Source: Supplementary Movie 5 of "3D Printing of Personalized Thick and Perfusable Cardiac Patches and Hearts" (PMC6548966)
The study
The authors print cardiac tissue from two cell-laden inks. Cardiac cells in a hydrogel made from decellularized omentum form the tissue; blood vessel-forming cells in gelatin, which liquefies at 37 °C and is washed out, form the vessels. Cardiac cells are either derived from human induced pluripotent stem cells or isolated from neonatal rats; which was used here is not stated.

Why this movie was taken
It is part of the functional test of the printed patch. The patch was loaded with the calcium dye fluo-4 AM (green, brighter when calcium rises) and filmed on an inverted fluorescence microscope. Single panel; the broad dark diagonal band is the lumen of a printed vessel (designed lumens are about 300 µm wide), with printed cardiac tissue on both sides. Acquisition was at 100 frames per second; the playback rate of this file is not stated and no clock is printed. Scale bar 100 µm.

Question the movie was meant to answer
Does the calcium signal in the cardiac tissue change over time, and if so, where and with what timing on the two sides of the vessel?

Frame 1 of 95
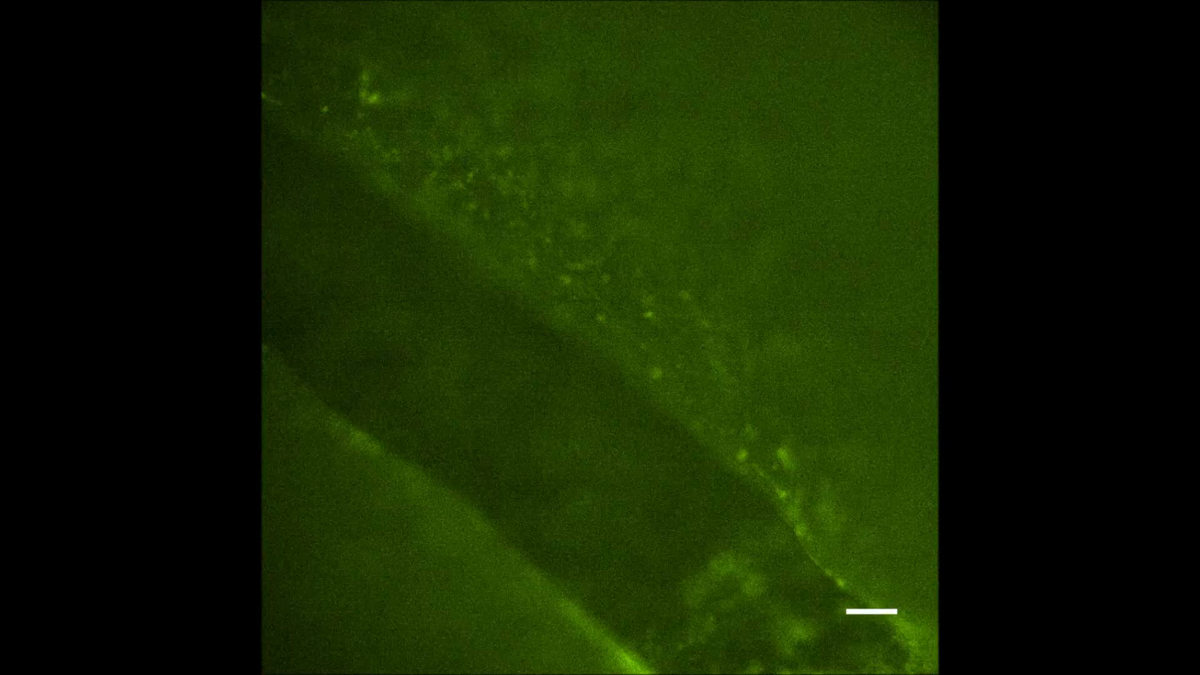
Cardiomyocytes in this printed patch sit in an omentum-derived hydrogel on both sides of a vessel channel, which was left open when its gelatin ink melted and washed out. In cardiac muscle generally, an action potential opens L-type calcium channels, and the entering calcium triggers further release from the sarcoplasmic reticulum through ryanodine receptors. Cytosolic calcium rises within tens of milliseconds, drives contraction, and is then cleared more slowly by SERCA and the sodium–calcium exchanger. Gap junctions carry the excitation from cell to cell, so well-coupled tissue fires almost together or as a travelling wave. The lumen, roughly 400 µm across here, is a gap that current cannot easily cross. Comparing fluo-4 timing on its two banks therefore asks whether they are joined through surrounding tissue.

The tissue is probably between beats now: fluo-4 is low and diffuse on both sides, with no bright front, although one frame cannot establish a baseline. Scattered bright cells along one bank may hold more dye or have high resting calcium, as stressed cells do; their identity, cardiac or endothelial, is not resolved. The brighter rim on the opposite wall could be denser or thicker tissue. A blurred clump within the lumen is probably out-of-focus cells or gel.

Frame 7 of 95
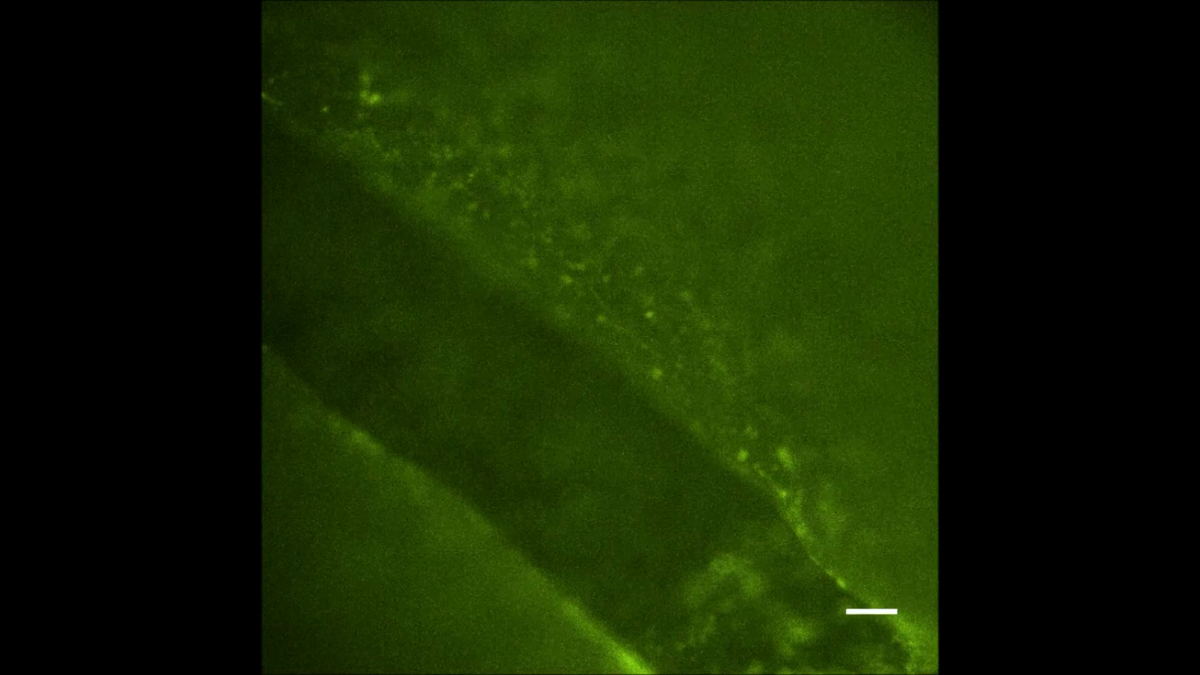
The tissue appears to stay at rest, with no clear calcium transient on either side of the lumen. Fluo-4 remains low and diffuse in both banks, and no front sweeps through them. At most, the cell-rich bank brightens very slightly, but the change is about the size of frame-to-frame variation and the neighbouring lumen lightens a little too, so it cannot be read as calcium release. The slightly crisper cells are probably a compression effect.

The scattered bright cells hold their signal without flashing, which fits steady high resting calcium or heavy dye loading better than independent firing, although a slow signal would not show over so short a span. Neither the walls nor the cells shift visibly, so there is no sign of contraction. This quiet stretch supports the earlier guess that the patch is between beats and provides a provisional baseline; it does not yet test whether the two banks are coupled.

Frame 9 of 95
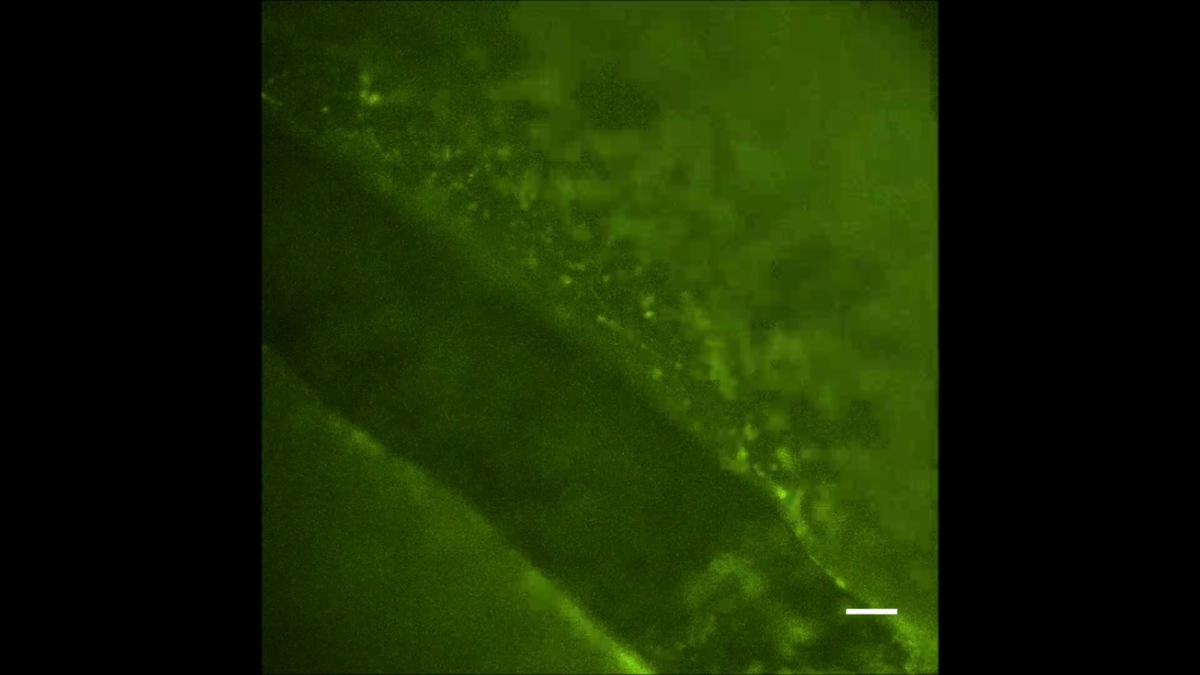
The cardiac tissue on the cell-rich bank now starts a calcium transient. Fluo-4 rises by about a third in the tissue far from the lumen, far more than the earlier flicker, while the lumen and most of the opposite bank stay at baseline. Such an abrupt, regional rise fits an action potential triggering sarcoplasmic reticulum release in many coupled cardiomyocytes almost together. A change in lamp brightness would have lifted both banks and the lumen. The preceding frame repeats the one before it, so the true onset is known only to within two frames.

The rise is strongest in the tissue away from the lumen and weaker toward the upper end of the bank and the vessel wall. That could mean excitation is arriving from the far side, but the blocky edges are compression and cannot be taken as a wavefront. The scattered bright cells beside the lumen change less, so they are probably not driving this beat.

A short stretch of the opposite rim also brightens, by roughly 15%, so release is probably beginning there too. The rest of that bank has not yet responded, so most of its muscle is delayed or has not been excited.

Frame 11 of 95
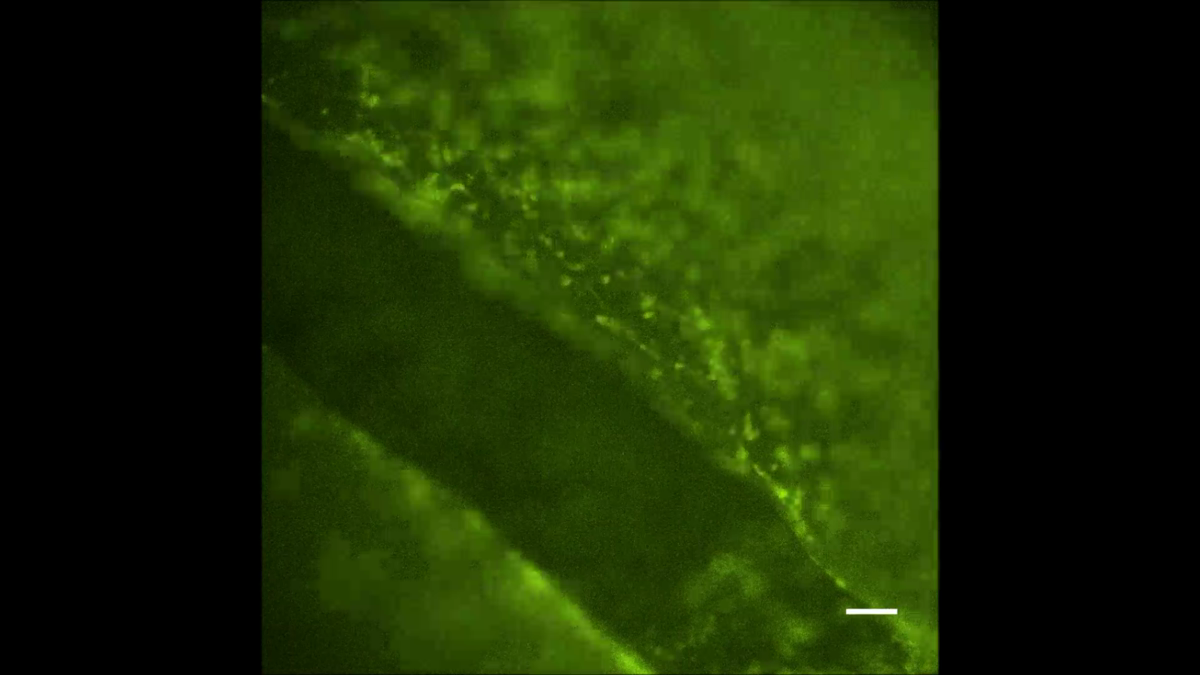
The calcium transient now involves both banks, with most of the opposite side following about one to two frames behind. On the cell-rich bank, fluo-4 keeps rising and reaches the vessel wall, first at a patch near its upper end and then along much of the edge. Across the channel, brightening spreads along the rim from the stretch that lit first and then appears in the tissue behind it. That local, patchy spread is hard to explain as light scattered from the first bank; the unchanged lumen does not settle the matter, because compression simply repeats its picture here.

The short lag favours delay over uncoupling. Excitation probably travels through cardiomyocytes above, below or around the channel, although a shared trigger or two nearly coincident pacemakers would look similar. If every acquired frame was kept, the lag would be 10–20 ms, but compression can postpone faint rises, making local order uncertain.

Some cells beside the wall also brighten now, so at least part of that population probably joins the beat. Cells at the bank's upper end shift about 4 µm toward the channel while the lower wall stays put, so shortening may be starting there.

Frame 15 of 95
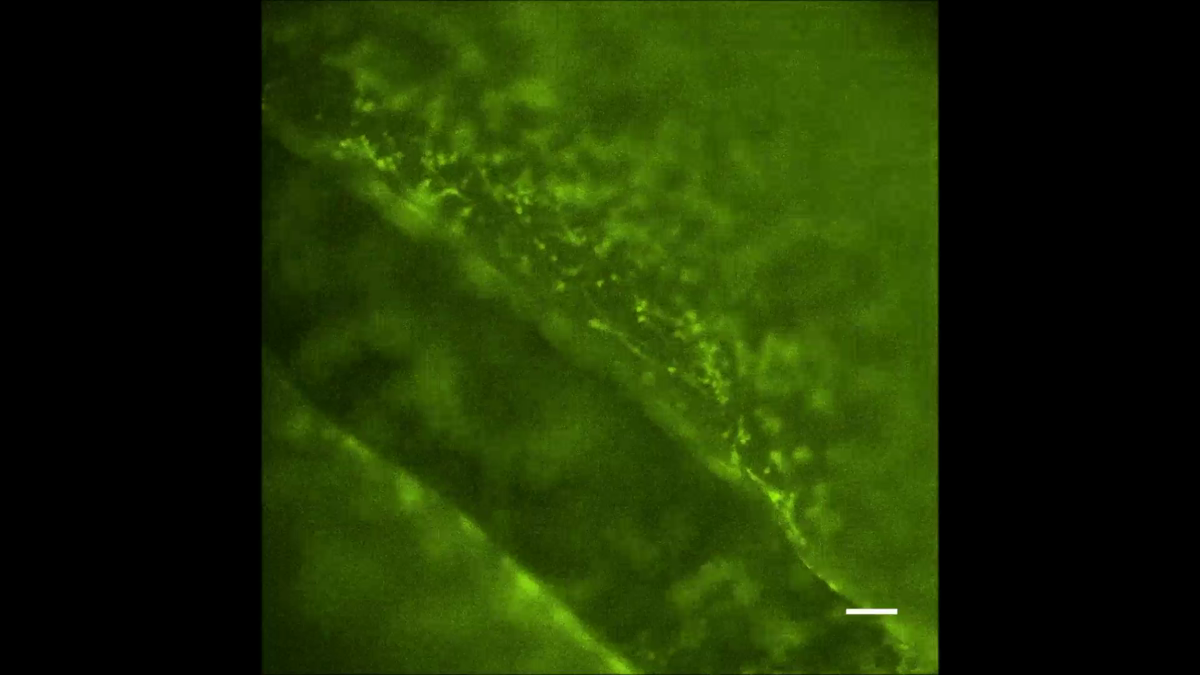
The patch is now contracting, with calcium near its peak, as expected when released calcium binds troponin C and starts myofilament shortening. Cells beside the cell-rich wall move together by about 10–20 µm toward the channel, and the opposite wall retreats the same way. The lumen is therefore mainly carried sideways, widening by about 5 µm rather than being squeezed, probably because stronger or less restrained muscle pulls the patch from beyond the field. A stage shift could add to this, but the upper end of the cell-rich bank moves first and in a different direction from the rest, and the movement follows the calcium rise. Fluo-4 has stopped climbing steeply on both banks; slight dimming far from the vessel could be early clearance or movement out of focus.

Blurred patches now brighten across the channel, probably from active cardiac tissue above or below the lumen, which could offer excitation a route between banks. Some of the apparent signal at the banks could be out-of-focus light from such tissue. Because the picture refreshes abruptly midway, compression may have delayed faint signal and motion, making the 10–20 ms lag insecure.

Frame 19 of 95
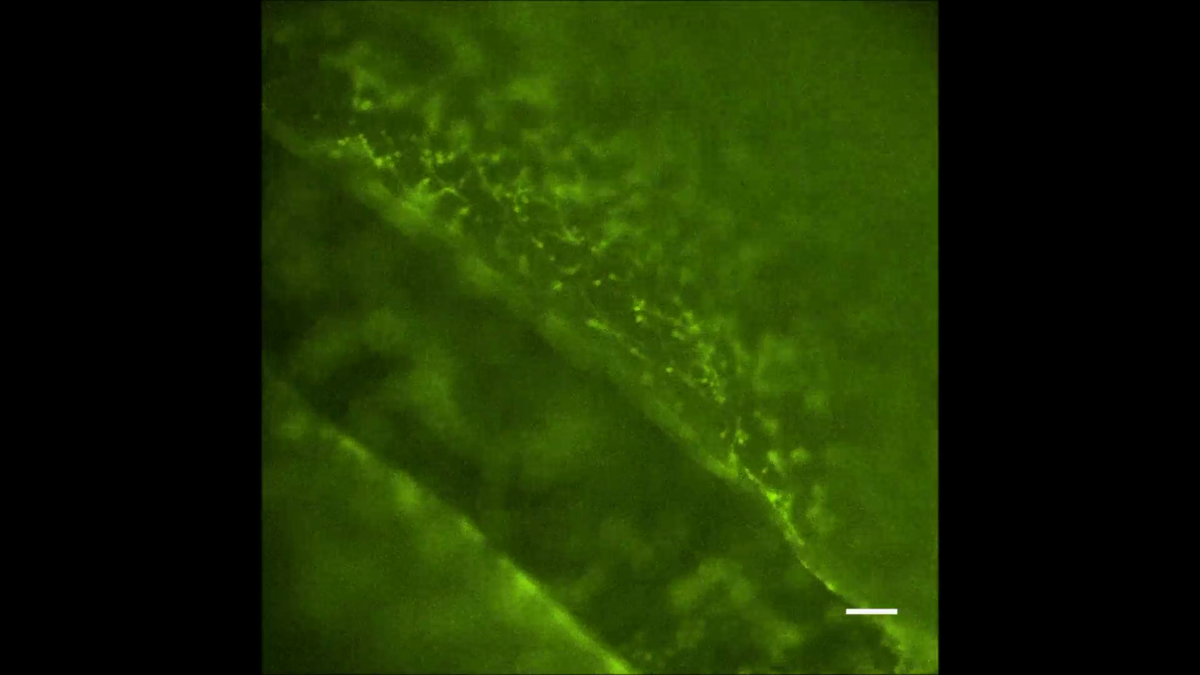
The cardiac tissue on the cell-rich bank has passed its calcium peak and is clearing calcium, presumably through SERCA back into the sarcoplasmic reticulum, with the sodium–calcium exchanger exporting some. Fluo-4 falls steadily through this interval, most clearly in the tissue far from the vessel, where the rise also began. The opposite bank and the blurred patches across the lumen hold nearly steady, so lamp dimming or bleaching is unlikely. This supports early clearance over the loss of focus considered before, and the later decline across the channel fits its later activation, although a longer transient there would look similar.

The fall is more gradual than the upstroke, as expected when pumps must undo a rapid release. Cells beside the wall still creep toward the lumen, by under about 10 µm, and have not recoiled. Shortening therefore appears to outlast the calcium peak, as it commonly does in heart muscle, because calcium leaves troponin C and crossbridges detach with a delay.

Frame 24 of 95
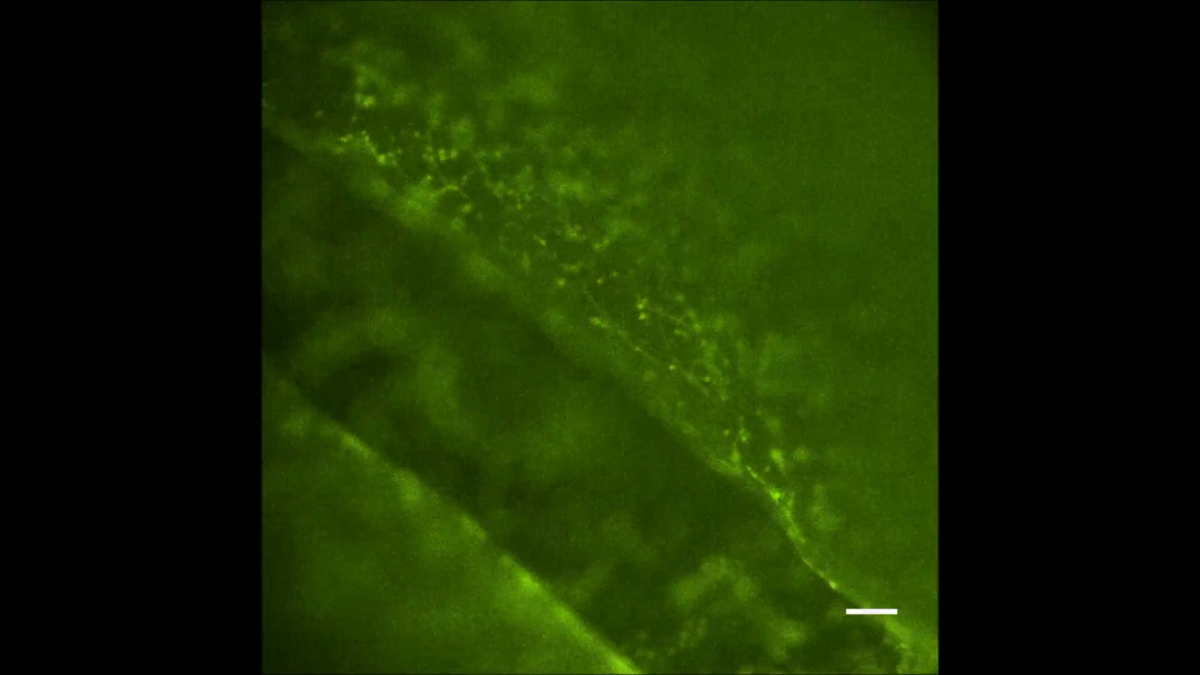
Calcium clearance has now spread to both banks, but the opposite bank soon stops recovering. Fluo-4 keeps falling on the cell-rich bank. The opposite rim and the tissue behind it, which had held nearly steady, dim as well, as do the blurred patches across the lumen more weakly. Dimming everywhere could on its own be lamp drift, but the cell-rich bank fell first, so sequential recovery fits better. Over the last two or three frames the tissue behind the opposite rim levels off at nearly a quarter above rest, while the cell-rich bank goes on falling to about a tenth above. Pumps there may clear calcium more slowly, or a little new release may be balancing them.

Late in the interval, cells beside the cell-rich wall stop creeping toward the lumen and drift back by roughly 5 µm, and the opposite rim shifts the same way. This small reversal fits crossbridges detaching while stretched matrix and neighbouring tissue pull the patch back. Most of the displacement remains, so mechanical recovery still lags calcium removal.

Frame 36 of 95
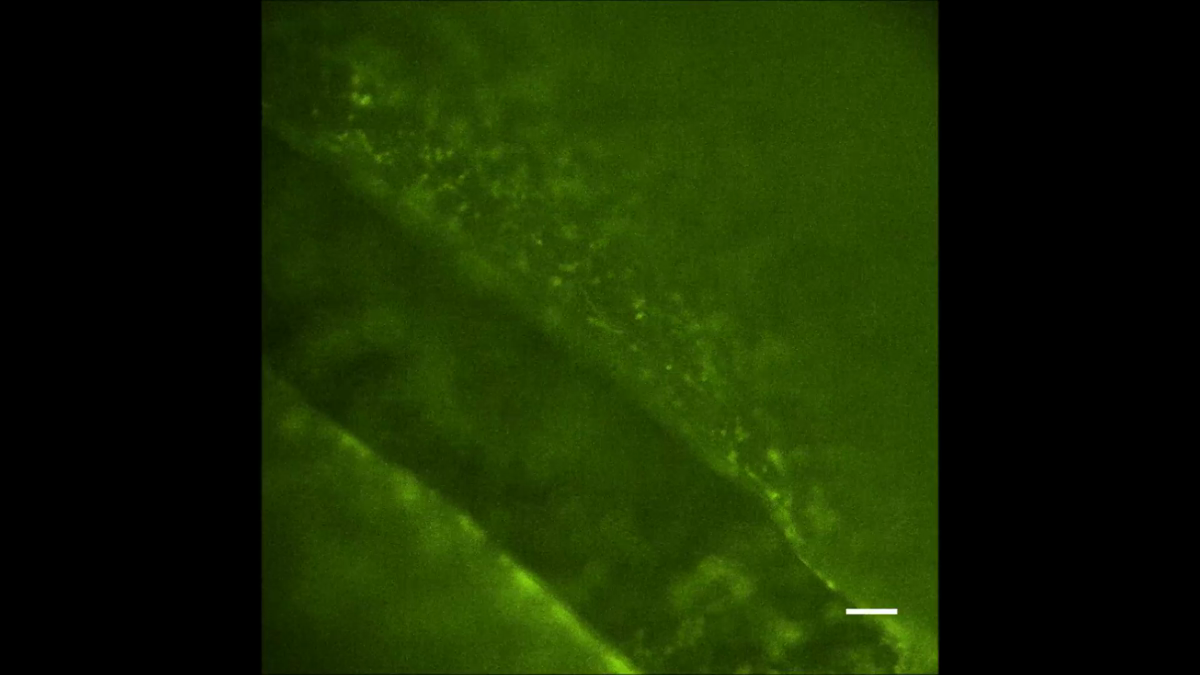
The opposite bank now releases calcium again on its own, between beats of the cell-rich bank. The tissue behind its rim holds its raised fluo-4 level instead of recovering, and then the rim climbs for about six frames before fading. In its brightest part the climb is about a quarter as large as in the first beat, and slower. Meanwhile the cell-rich bank, its wall cells and the blurred lumen patches dim steadily, which rules out lamp drift and light spilling across. The sequence from tissue to rim reverses the first beat's order, so this release probably starts on the opposite side. A local pacemaker, a re-entering wave or spontaneous sarcoplasmic reticulum release could each do this; in rat trabeculae treated with isoproterenol and caffeine, neighbouring myocytes can synchronize such spontaneous release (PMC6062622). The cell-rich bank does not answer, so coupling from this side is blocked or weak at this moment.

Across the channel, many of the small cells beside the wall dim with the tissue behind them, which suggests they took part in the beat, although slight defocus could contribute. The whole field slides about 8 µm in the contraction direction and partly returns. Muscle contracting elsewhere or the new release may pull it, or the patch may be drifting.

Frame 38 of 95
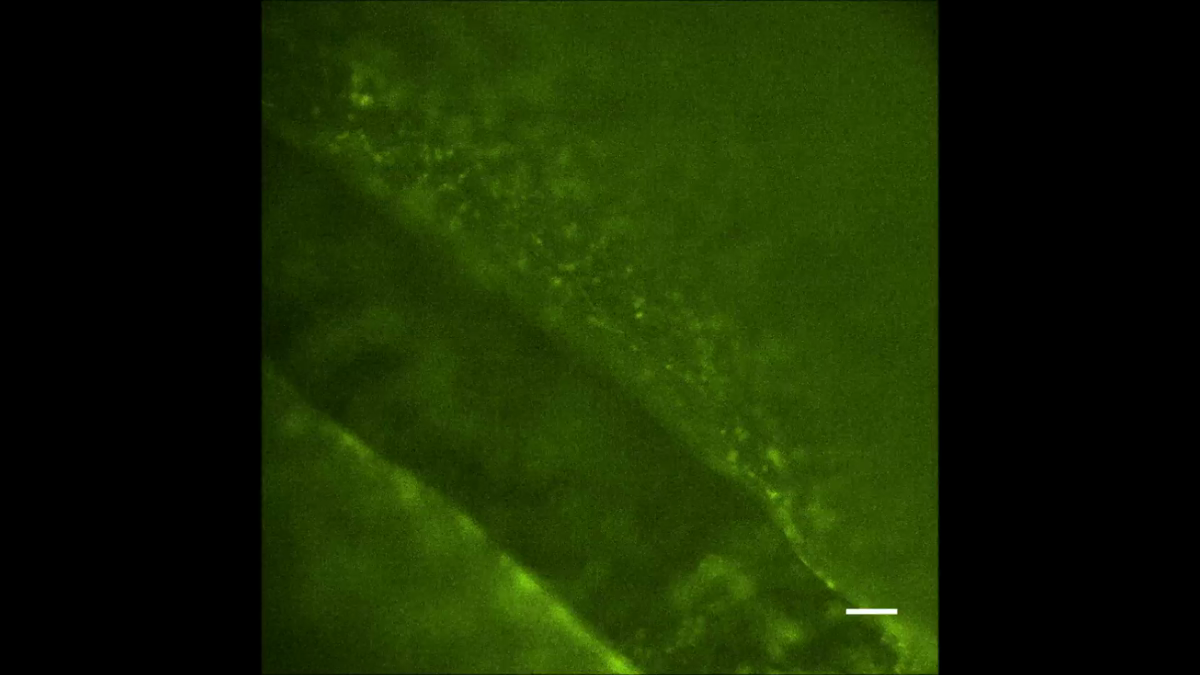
The cell-rich bank is still in the slow tail of calcium recovery, and little new happens there in these two frames. Fluo-4 among the cells beside the wall looks at most slightly lower. Because the image grain is refreshed at the same time, that dimming cannot be firmly assigned to clearance. The tissue behind the opposite rim, still well above its resting level after its extra release, brightens again by about 2% in the last frame. The rest of the field does not, so another release may be starting there, but so small a step is not secure alone.

The wall cells and opposite rim hold their positions to within a few micrometres, so the back-and-forth movement in the last note has paused. The muscle here is probably near a balance between fading crossbridge tension and the pull of the surrounding matrix, although two frames could simply miss a slow recoil. If every acquired frame was kept, about 0.3 s has passed since the upstroke, and a slow late decay at this stage is plausible for cultured cardiac tissue.

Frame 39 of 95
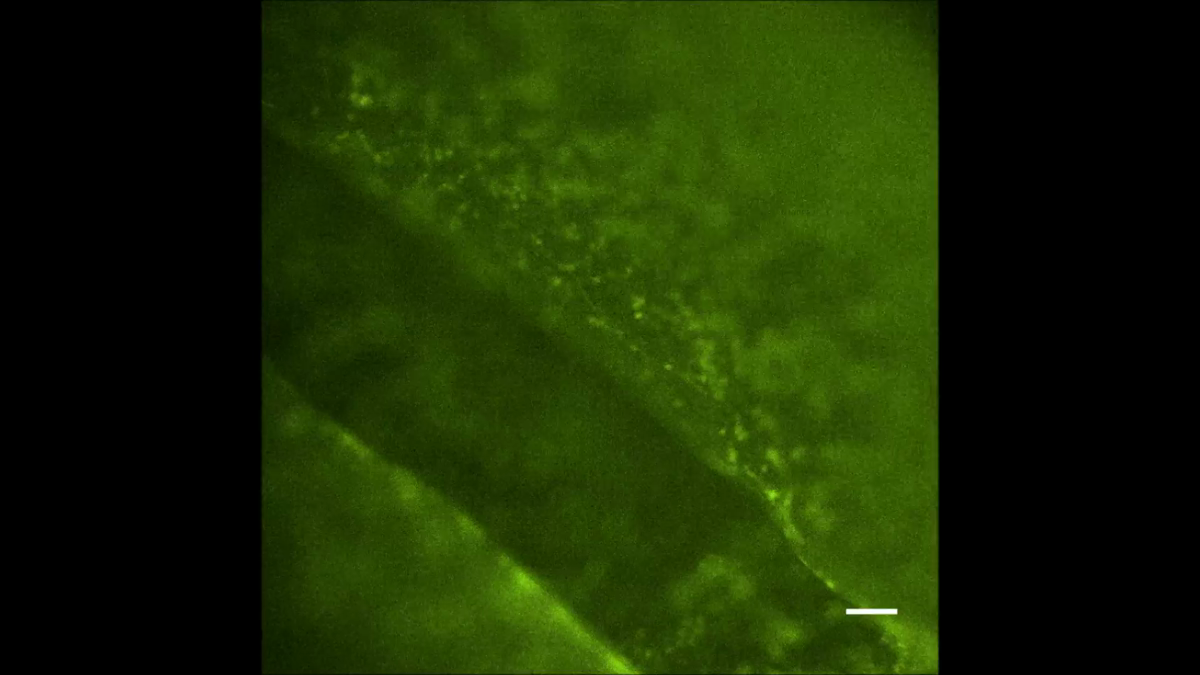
The cardiac tissue on the cell-rich bank fires a second beat. Within one frame, fluo-4 jumps by about 30% in the tissue away from the lumen, ending the slow recovery, while the lumen and its blurred patches stay unchanged, so a lamp flicker is unlikely. The rise again reaches the strip along the vessel wall and the bank's upper end least, though some cells set slightly back from the wall brighten. Repeating the first beat's order suggests a consistent source or entry route, probably beyond the field on this side.

The tissue behind the opposite rim is already rising too, by a further 2–3%. It is not trailing as it did in the first beat, and may even have started a frame earlier, so this bank probably has a trigger of its own or a different route of excitation.

The wall cells have not shifted, as expected if calcium release precedes shortening. Upstrokes are about 30 frames apart. If every acquired frame was kept, that is roughly 0.3 s, or 200 beats per minute. One culture of neonatal rat cardiomyocytes beat at about 129 per minute (PMC3440323), and human iPSC-derived cells usually beat more slowly, so the tissue is unusually fast or paced, or the file omits frames. The earlier millisecond estimates remain provisional.

